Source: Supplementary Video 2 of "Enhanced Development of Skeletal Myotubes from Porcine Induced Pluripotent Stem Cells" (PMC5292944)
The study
The authors try to turn naive-type pig induced pluripotent stem cells into skeletal muscle in culture. They use the GSK3B inhibitor CHIR99021, the DNA methylation inhibitor 5-aza-cytidine and an added, estradiol-activated MYOD1 (MyoDER), followed by a terminal differentiation medium. They then test the physiology of the resulting cells.

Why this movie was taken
It is part of the calcium imaging of the differentiated cells, and records them with no electrical or chemical stimulus. Day 6 cultures (day 0 is the start of induction) on coated glass coverslips were loaded with the calcium dye Fluo-4 AM and imaged at room temperature in saline containing 1 mM calcium, on a resonance-scanning confocal microscope at 27.56 frames/s. One field of view is shown. The colours are a heat map of cytosolic calcium signal, from blue (low) through red to white (high); they are not different markers. Playback is in real time; the printed clock runs from 0.0 to 9.8 s. No scale bar is given.

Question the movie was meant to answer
Without any stimulus, how does the cytosolic calcium signal behave over time in individual myotubes, and how does it compare between myotubes in the same field?

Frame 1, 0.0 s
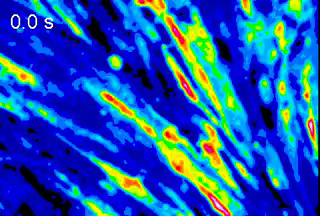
These pig iPSC-derived cells, driven toward muscle by MyoDER, have by day 6 formed long, slender, roughly parallel cells, as expected of myotubes, which form when myoblasts align and fuse. Nuclei and sarcomeres cannot be seen here, so fusion and maturity remain unproven.

In mature skeletal muscle, an action potential makes the voltage sensor Cav1.1 open RyR1, the sarcoplasmic reticulum releases calcium, troponin C binds it to permit contraction, and SERCA pumps it back. Cultured myotubes can also cycle calcium without a nerve, through spontaneous depolarisation or store release. With no stimulus given, this recording asks whether these cells do so, and whether neighbours fire together or independently.

At the start the cells already differ: several elongated cells carry high Fluo-4 signal along part of their length, beside similarly shaped cells with low signal and a dim surrounding population, probably resting, thin or poorly differentiated. A small rounded cell with moderate signal is probably unfused or unhealthy. Because Fluo-4 is not ratiometric, dye loading and cell thickness could also produce these differences, including the bright stretches within single cells. One frame cannot separate a transient from a steadily bright cell; only change over time can.

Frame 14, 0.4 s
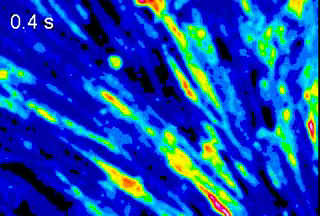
Individual cells are cycling calcium without a stimulus, and not in unison. Several myotubes, including the long central one and the adjacent pair above it, lose Fluo-4 signal gradually over 0.4 s, as expected if they were caught in the falling phase of transients, with SERCA probably returning calcium to the store. Over the same interval a thin myotube on the left, dim at first, brightens along much of its length. A branched cell on the right rises within about 0.1 s, then starts to fade, fitting fast release and slower removal.

Opposite changes in the same field argue against bleaching or a focus shift as the general cause, and against one shared trigger, though small groups could still be coupled. Dye loading alone cannot explain the changing cells. The rounded cell and the brightest myotube hold nearly steady, so their signal may reflect sustained calcium, dye load or thickness. Whether release follows spontaneous action potentials or starts at the store remains open.

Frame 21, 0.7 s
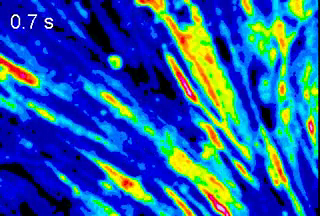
A wave of new transients now begins, staggered by roughly 0.2 s. A myotube at the left edge goes from low to near-maximal Fluo-4 signal within about 0.1 s around 0.5 s, along its whole visible length. Elongated cells at the lower right and bottom follow near 0.6 s, then a broad upper-central cell and its slender neighbours by 0.7 s. Such abrupt, cell-long rises fit fast store release through RyR, probably spread by a spontaneous action potential, though neither is measured here.

The slender pair that was fading rises again, so at least these cells cycle repeatedly. Meanwhile the thin left myotube, which rose earlier, declines slowly, consistent with calcium removal.

Near-simultaneous rises among upper-central neighbours suggest local coupling, perhaps gap junctions or one branched syncytium, but coincidence remains possible. The long central myotube's upper segment and the rounded cell stay nearly steady, so there is still no field-wide synchrony.

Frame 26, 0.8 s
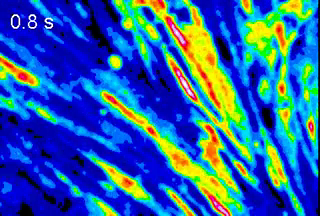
The long central myotube now joins the activity, raising calcium over about 0.2 s until its upper stretch and the broad part below form one continuous high-signal band. The dim link between them fills without a clear travelling front, so this is probably one cell, or closely coupled cells, releasing calcium at several sites.

The short cell just right of this myotube is recruited in two steps. Its upper end was already high by 0.7 s, and its lower body jumps within two or three frames at the end, more than 0.1 s later, as expected of abrupt RyR release. Either release spreads within one cell after a pause, or two cells abut here. Top-central neighbours are also recruited one after another, the last slender one near 0.8 s, which fits local coupling or independent cells firing by chance.

Meanwhile the left-edge, thin left and lower-right myotubes decline, so removal and release coexist across the field. The rounded cell brightens only slightly, and light from its firing neighbours could explain that.

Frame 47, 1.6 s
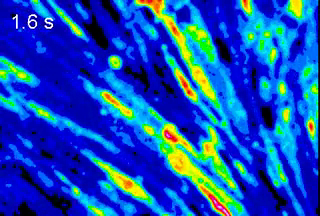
Calcium removal now dominates: most cells that fired in the last wave are in the falling phase. The broad upper-central cell, its slender neighbours, the left-edge myotube and the right spindle-shaped myotube lose Fluo-4 signal over roughly 0.5 to 0.8 s, several times longer than their rises took. That asymmetry fits brief release followed by SERCA uptake, probably slowed by room temperature; human myotubes also clear calcium about six times more slowly than adult fibres and contain little SERCA (PMC4545874). Dye kinetics may stretch the decay too. The central myotube fades, its dim link separating the two bright stretches again.

Some cells still fire on their own schedule. Around 1.1 s the thin left myotube brightens again, most strongly in its distal half, then fades by 1.6 s, so it too cycles repeatedly. At 1.0 s a slender cell at the upper left and a curved cell bordering the central myotube's broad part switch on within a frame of each other. The curved cell starts while the central myotube is already high and outlasts it, arguing against tight coupling between them. The brightest lower myotube and the spindle-shaped cell to its left barely change, so sustained calcium or dye load remains possible there.

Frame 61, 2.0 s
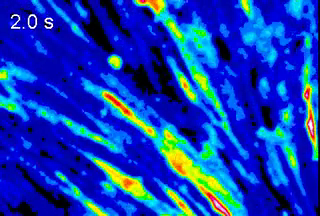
A new round of firing starts while the earlier wave is still being cleared. The branched cell on the right raises calcium abruptly near 1.6 s and is mostly back down by 2.0 s, at least its second transient. The right-edge myotube builds over about 0.3 s from a bright stretch to the top of the Fluo-4 scale along much of its length, and stays high.

The central myotube fires again about 1.2 s after its last rise. Its upper stretch and dim link brighten together within roughly 0.1 s, too quickly to show a front, which favours fast electrical spread along one cell. Its earlier slow climb is therefore not a fixed trait; perhaps release sites were then less well recruited. The thin left myotube's distal half and a slender bottom cell also rise near 2.0 s.

The upper-central group keeps declining, and the cell bordering the central myotube falls as that myotube rises, further evidence against tight coupling or a shared pacemaker.

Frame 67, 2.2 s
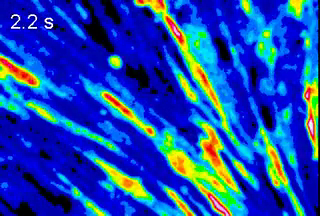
Another burst of firing runs through the field in about 0.2 s, again cell by cell. The long slender upper-central myotube goes first, its Fluo-4 signal climbing along its whole length over two to three frames with no visible front, and it stays high. For a moment it is high alone, a narrow unbroken line from the top of the field down past the broad cell beside it. That broad cell only begins to rise at the end of this interval, and the shorter slender neighbour has not yet risen. A lag of more than 0.1 s weakens my earlier suggestion that this group is one syncytium; tight electrical coupling also looks unlikely, though slower, looser coupling does not.

Near 2.1 s a spindle-shaped myotube on the right switches on within about 0.1 s while the adjacent branched cell fades. The left-edge myotube and the short cell beside the central one then fire almost together near 2.2 s, although cells lying between them do not, so a wave passing from cell to cell is unlikely.

Both had fired before, so release recurs after more than a second, probably once stores and channels recover. The central myotube stays high, with removal not yet evident.

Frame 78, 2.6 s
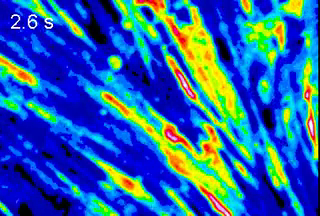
The upper-central group is firing again about 1.6 s after its last shared rise, in sequence. The long slender myotube led at 2.1 s; the broad cell beside it and the shorter slender neighbour rise across their visible lengths by 2.3 s, and the latter nears the top of the Fluo-4 scale by 2.4 s. Cells on the group's other side follow around 2.4 s. Recruitment of the same group twice makes loose coupling more plausible. Partly fused rat myotubes in culture are electrically coupled in this way (PMC5095645), though gap junctions, mechanical pull or similar intrinsic rhythms could also do this.

The upper-right group rises too. Beside the central myotube's link, the curved cell climbs to near maximum between 2.4 and 2.5 s, and the slender upper-left cell again rises within about a frame of it, as at 1.0 s. The central link brightens about 0.1 s later.

The left-edge, thin left and right spindle-shaped myotubes meanwhile decline, probably through SERCA uptake, so clustered firing still falls short of field-wide synchrony.

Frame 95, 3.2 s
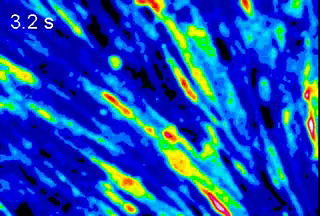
Calcium removal dominates again, with far fewer cells firing than in the last burst. The broad upper-central cell, the slender neighbours and the upper-right group lose Fluo-4 signal gradually over about 0.6 s, probably as SERCA refills the stores. The broad cell's lower end and outer flank drop first, leaving an upper patch and a narrow strip along its edge. That strip lies where the long slender myotube ran when it was high alone at 2.2 s, so it is probably that myotube's lower run, clearing more slowly than the broad cell pressed against it.

Firing has not stopped. A slender cell below the lower spindle-shaped myotube rises from low to high between 2.7 and 2.8 s, then declines slowly, while that myotube barely changes. The left-edge myotube and the central myotube's upper stretch brighten again before their earlier signal has cleared, then ease, suggesting that release can recur on a partly elevated baseline. A cell beside the right-edge myotube rises by 3.2 s. The right-edge myotube itself stays near maximum, consistent with sustained calcium or display saturation.

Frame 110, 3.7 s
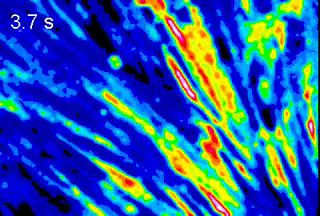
The quiet spell ends with another burst, centred on the right-hand and upper-central cells. The branched cell on the right fires first, near 3.4 s. The long slender upper-central myotube follows along its whole length by 3.5 s, the broad cell beside it within one or two frames, then the shorter slender neighbour by 3.6 s. The upper-right group and right spindle-shaped myotube rise by 3.7 s, and slender cells along the bottom fire near 3.6 s.

The upper-central group has now fired together three times, with the long slender myotube again leading, which strengthens the case for loose coupling, though similar rhythms remain possible. The broad cell's lag has shrunk from about 0.2 s to 0.05 s, so the delay is not fixed. Thin cells on the group's left flank, which joined both earlier rounds, stay low or rise only weakly, as if the drive fell short of their threshold. The short cell beside the central myotube again brightens at its upper end before its lower body.

Meanwhile the left-edge myotube falls to low signal, probably by SERCA uptake, and the lower spindle-shaped cell barely changes, so recruitment is incomplete. The central myotube's link re-brightens only modestly.

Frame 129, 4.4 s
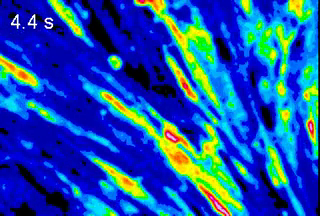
Activity now shifts toward the left and centre while the right-hand cells clear the last burst. Between 3.9 and 4.0 s three cells rise almost together: the left-edge myotube, the slender upper-left cell and the curved cell beside the central myotube's link. The upper-left and curved cells have now fired within a frame or two of each other three times, near 1.0, 2.4 and 4.0 s. They also point at each other along one line with a dim stretch between, so they may be two visible lengths of one long myotube that thins or leaves the focal plane, or two cells joined end to end. The left-edge myotube fired at other times before, so its coincidence with them is more likely chance.

The curved cell reaches the top of the Fluo-4 scale while the central myotube's link fades. The central myotube then brightens along its upper stretch and link between 4.2 and 4.4 s. This opposite behaviour suggests two separate cells without tight coupling.

The upper-central group declines, and the broad cell's lower end and outer flank again clear before the long slender myotube along its edge. A thin branched cell in the upper-right group rises by 4.4 s as its neighbours stay low.

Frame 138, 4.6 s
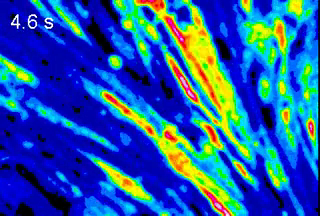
The upper-central group fires for a fourth time, about 1.1 s after its last burst and now almost in unison. Just before 4.6 s, the long slender myotube, the broad cell, the shorter slender neighbour and low-signal thin cells on the group's left flank all gain Fluo-4 signal within about two frames, with no clear leader or front. The left-flank cells sat out the third round and now rise with the rest, so their recruitment can fail and recover, as expected if coupling is loose and each cell must reach its own threshold.

The upper end of the short cell beside the central myotube, a slender cell below it and the upper-right group join in the same burst. Repeated recruitment this tight strengthens the case for local electrical coupling, through gap junctions or incomplete fusion, although a shared rhythm remains possible.

Not every cell has joined: the left-edge and right spindle-shaped myotubes keep declining, and the central myotube's upper stretch, already climbing since 4.4 s, merely stays high.

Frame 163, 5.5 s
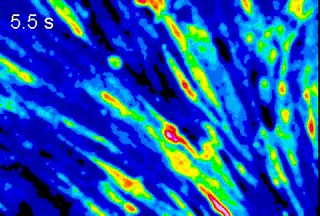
The last burst spreads wider before calcium removal takes over. By 4.8 s the left-edge and right spindle-shaped myotubes fire too, although low-signal cells between them still argue against a travelling wave. A broad, faint cell beside the central myotube's upper end also rises, then fades over about 0.7 s; its low Fluo-4 signal probably reflects a thin or less differentiated cell. Slender cells along the bottom follow between 4.9 and 5.1 s, with the branched cell on the right.

The upper-central group then clears, probably by SERCA uptake, the broad cell's lower end and outer flank again ahead of the long slender myotube. The right-edge myotube, high since about 2 s, has also come down, so it was in one unusually long transient rather than permanently loaded.

Around 5.4 s the curved cell fires again, about 1.4 s after its last rise, while the central myotube's link fades. The slender upper-left cell rises with it to within about a frame, for the fourth time, but the left-edge myotube, which fired with them at 4.0 s, is now declining. That leaves the left-edge cell as the coincidence, and makes one long myotube, or two joined end to end, the better reading of the other pair.

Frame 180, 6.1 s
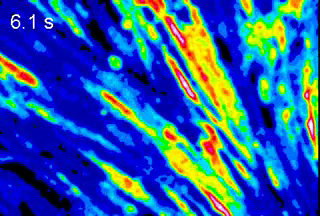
The upper-central group releases calcium for a fifth time, about 1.3 s after its last burst. Until 5.8 s its myotubes were still clearing calcium. By 5.9 s the long slender myotube, broad cell and shorter slender neighbour have all jumped in Fluo-4 signal, with no clear leader. Thin cells on the left flank follow at 6.0 to 6.1 s, whereas last time they rose with the rest; this variable delay fits loose coupling, or cells with separate but similar rhythms.

The short cell beside the central myotube again rises at its upper end first, and about 0.1 s later its lower body rises as a block, with the step at the same place as before and no front moving down. Two abutting, coupled cells now fit better than release creeping along one.

The right-edge myotube fires again near 5.5 s, 3.7 s after its last rise, so it cycles far more slowly than its neighbours. The left-edge myotube and upper-right group also fire by about 6.0 s. The central myotube's upper stretch and the faint cell beside it rise by 6.1 s, just as the curved cell and right spindle-shaped myotube decline, so recruitment is broad but not field-wide.

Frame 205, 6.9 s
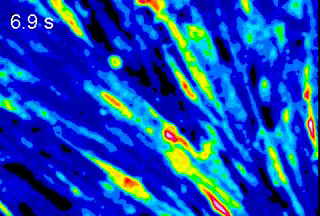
The slender upper-left cell and the curved cell beside the central myotube's link release calcium together between 6.5 and 6.6 s, for the fifth time running and now after a shorter interval of about 1.2 s. Two independent rhythms would be unlikely to shorten together. Because the two lie along one line, the simplest reading is one long myotube whose middle is thin or out of the focal plane, or two end-to-end cells that are tightly coupled; an unseen shared input is also possible. No front is resolved along the dim stretch between them.

The central myotube runs on a different schedule. Its upper stretch and link peak together near 6.2 s, then lose Fluo-4 signal, the link most, while the curved cell climbs to the top of the scale, again suggesting separate cells. The right spindle-shaped myotube fires near 6.2 s and its branched neighbour about 0.2 s later, so these two are not tightly tied.

The upper-central group, short cell and left-edge myotube are clearing calcium, and the broad cell's lower end and outer flank again fade ahead of the long slender myotube.

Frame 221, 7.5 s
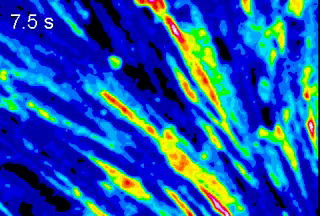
The upper-central group begins a sixth round about 1.4 s after its fifth, this time with a clear leader. Between 7.2 and 7.3 s the long slender myotube releases calcium along its whole length, again high alone as at 2.2 s; the broad cell pressed against it stays low until 7.4 s, then rises by 7.5 s, when the short cell's upper end also fires. A lag of about 0.2 s between touching cells, near zero in other rounds, shows that they are separate and at most loosely coupled.

The central myotube seems to release in two phases. Its broad part builds from about 7.1 s and its link fills gradually through 7.4 s, then upper stretch and link jump together by 7.5 s. Local store release probably precedes a faster, regenerative release. The curved cell clears meanwhile, again behaving separately.

Elsewhere the thin left myotube fires near 7.1 s, and the branched right cell by 7.5 s, as its spindle-shaped neighbour declines. Activity remains widespread but staggered.

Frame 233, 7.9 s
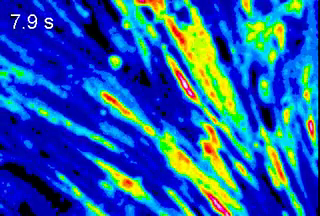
The sixth round of calcium release spreads through the upper-central group one cell at a time. After the long slender myotube, the broad cell fills further and the shorter slender neighbour jumps to high Fluo-4 signal within about two frames, near 7.5 s. Thin left-flank cells follow from 7.5 to 7.6 s. Only the first step is long, about 0.2 s; once the broad cell fires, the rest follow within roughly 0.1 s. This fits loose electrical coupling, with each cell needing time to reach threshold, though staggered intrinsic rhythms could look similar.

The short cell again rises at its upper end just before its broader lower body, which is high by 7.6 s. The gap between the two parts is shorter than in some earlier rounds, so it varies like the delays between neighbours, as expected of two adjacent cells rather than one with a favoured release site.

On the right, the spindle-shaped myotube fires near 7.8 s as the branched cell fades, so these neighbours remain out of step. The central myotube's upper stretch and link ease from their peak, while the shorter slender neighbour stays near maximum, so removal has begun unevenly.

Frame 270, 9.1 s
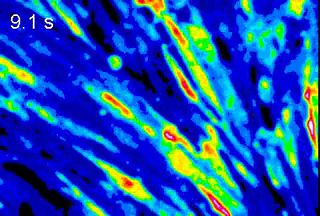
The upper-central group releases calcium for a seventh time, about 1.1 s after its sixth round began. After clearing until 8.3 s, the long slender myotube, its shorter neighbour and the broad cell are all high by 8.5 s, as are left-flank cells. This time the broad cell starts a frame or two before the long slender myotube, so no one cell always leads. By 9.1 s its flank and lower end have faded first again.

The curved and slender upper-left cells rise together by 8.5 s, peaking near 8.7 s, their sixth joint transient in six. Their shared interval has lengthened from about 1.2 to 1.9 s, and independent rhythms would be very unlikely to shift together, so one long myotube partly hidden from view, or two tightly coupled in line, is the best reading. The central myotube's upper stretch and link fire within about 0.1 s of them, unlike before, and the left-edge myotube follows near 8.6 s.

This is one of the broadest bursts so far: by 8.6 s about four-fifths of the area that ever fires is high. Yet the right spindle-shaped myotube declines through it all and the branched cell waits until about 8.9 s, so field-wide synchrony is still absent.

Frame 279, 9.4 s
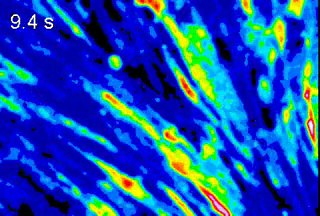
The central myotube releases only locally this time. A patch in its broad part brightens near 9.2 s and its link rises modestly from 9.3 to 9.4 s, but its upper stretch does not fire and stays in its falling phase. Local release therefore need not trigger the faster, cell-wide step seen at 7.5 s, perhaps because less than a second has passed since that stretch last fired and its channels or stores have not recovered. A separate cell crossing the link could look similar. The curved and upper-left cells lose Fluo-4 signal together meanwhile.

The thin left myotube's distal half rises between 9.2 and 9.3 s while its proximal half declines. I treated it as one cell, but opposite phases suggest two cells end to end, or release confined to one segment.

The upper-central myotubes clear calcium for most of the interval. In the upper-right group a lower cell rises by 9.3 s, then the thin branched cell, and by 9.4 s the broad cell's outer flank and the long slender myotube's middle just begin to rise, so the next round may start from that side. A slender bottom cell also switches on within a few frames. The left-edge myotube declines, so release remains staggered.

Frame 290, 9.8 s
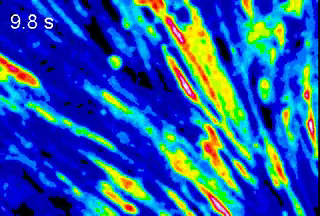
The upper-central group releases calcium an eighth time, about 1.1 s after its seventh round. The broad cell's outer flank and the long slender myotube's middle, already stirring at 9.4 s, are high by 9.5 s, with the long myotube's upper end and the shorter neighbour a frame or so behind. The order again differs from earlier rounds, which argues against a fixed pacemaker. The short cell's upper end follows by 9.5 s, and its lower body and the left-flank cells by 9.6 s, a sequence that again fits loose coupling.

The right spindle-shaped myotube fires near 9.7 s, as does the left-edge myotube while the curved and upper-left cells decline, so its link to that pair looks weak. The slender cell below the lower spindle-shaped myotube fires for only the third time, so cells differ widely in rate. The thin left myotube now brightens along both halves, so one cell with variable local release, or two coupled cells, remains possible.

The central myotube's link clears. To the end, these unstimulated cells cycle calcium repeatedly, clustered locally but never field-wide; electrical drive and coupling remain untested here.

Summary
By day 6, these pig iPSC-derived cells include long, aligned, myotube-like cells that raise and clear cytosolic calcium repeatedly without stimulation. Most rise within about 0.1 to 0.2 s, with no resolvable front, then decline over roughly 0.4 to 0.8 s. This fits rapid store release, probably through RyR, followed by slower SERCA uptake, though neither protein was tested; slow decay is also typical of human myotubes, which hold little SERCA (PMC4545874).

The upper-central group fired eight times, near 0.7, 2.1–2.4, 3.5, 4.6, 5.9, 7.2–7.6, 8.4 and 9.5 s, about 1.1 to 1.5 s apart. The central myotube kept its own irregular schedule, with rises near 0.8, 2.0, 2.7, 4.4, 6.0, 7.4 and 8.5 s and only a local rise in its link near 9.4 s. The curved and upper-left cells fired together near 1.0, 2.4, 4.0, 5.4, 6.6 and 8.5 s. The right-edge myotube was much slower (1.8, 5.5 and 8.3 s). A few cells, including the brightest lower myotube, stayed high throughout, reflecting sustained calcium, heavy dye load or display saturation. Transients did not visibly die out by 9.8 s.

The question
Without a stimulus, most of the prominent myotubes show repeated calcium transients, while others stay steadily high or low. Timing differs between myotubes: local groups fire nearly together and much of the field swells into bursts, in which up to about four-fifths of the active area is high against about one-seventh in the quietest moments, but the whole field never fires as one. At 2.0 s the central myotube is high while the upper-central group is low; at 6.9 s the curved and upper-left cells are high while the left-edge myotube is low; at 9.8 s the upper-central group and left-edge myotube are high while that pair is low.

The movie answers clearly that activity is spontaneous, repeated and only partly synchronised. It answers only partly on amplitude, because Fluo-4 is not ratiometric, and regularity, because 9.8 s holds few cycles. It does not show mechanism.

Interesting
First, the upper-central cells burst together eight times, but the leader and delays vary: the long slender myotube leads the touching broad cell by about 0.2 s at 2.1 and 7.2 s, yet the broad cell starts first at 8.3 s, and left-flank cells nearly skip the 3.5 s round. This could mean loose coupling without a fixed pacemaker, as recorded between partly fused rat myotubes (PMC5095645). I am moderately sure. Gap-junction block, dye transfer or paired recording would test it.

Second, the curved cell and the upper-left cell rose within a frame or two of each other in all six of their transients, even as the interval changed from about 1.2 to 1.9 s, and they lie along one line. They are probably one long myotube whose middle is thin or out of focus, or two tightly coupled end to end; chance is very unlikely. I am fairly sure they are linked, less sure how. A z-stack with membrane and nuclear labels, or stimulating one end, would tell.

Third, the central myotube's broad part builds before its link and upper stretch jump at 7.1–7.5 s, but at 9.2–9.4 s only the broad part and link rise. Local release may sometimes trigger a regenerative step and sometimes fail; with one example of each, and abutting cells able to look similar, confidence is low. Simultaneous voltage imaging, with tetrodotoxin or ryanodine, would separate electrical from store-driven release.

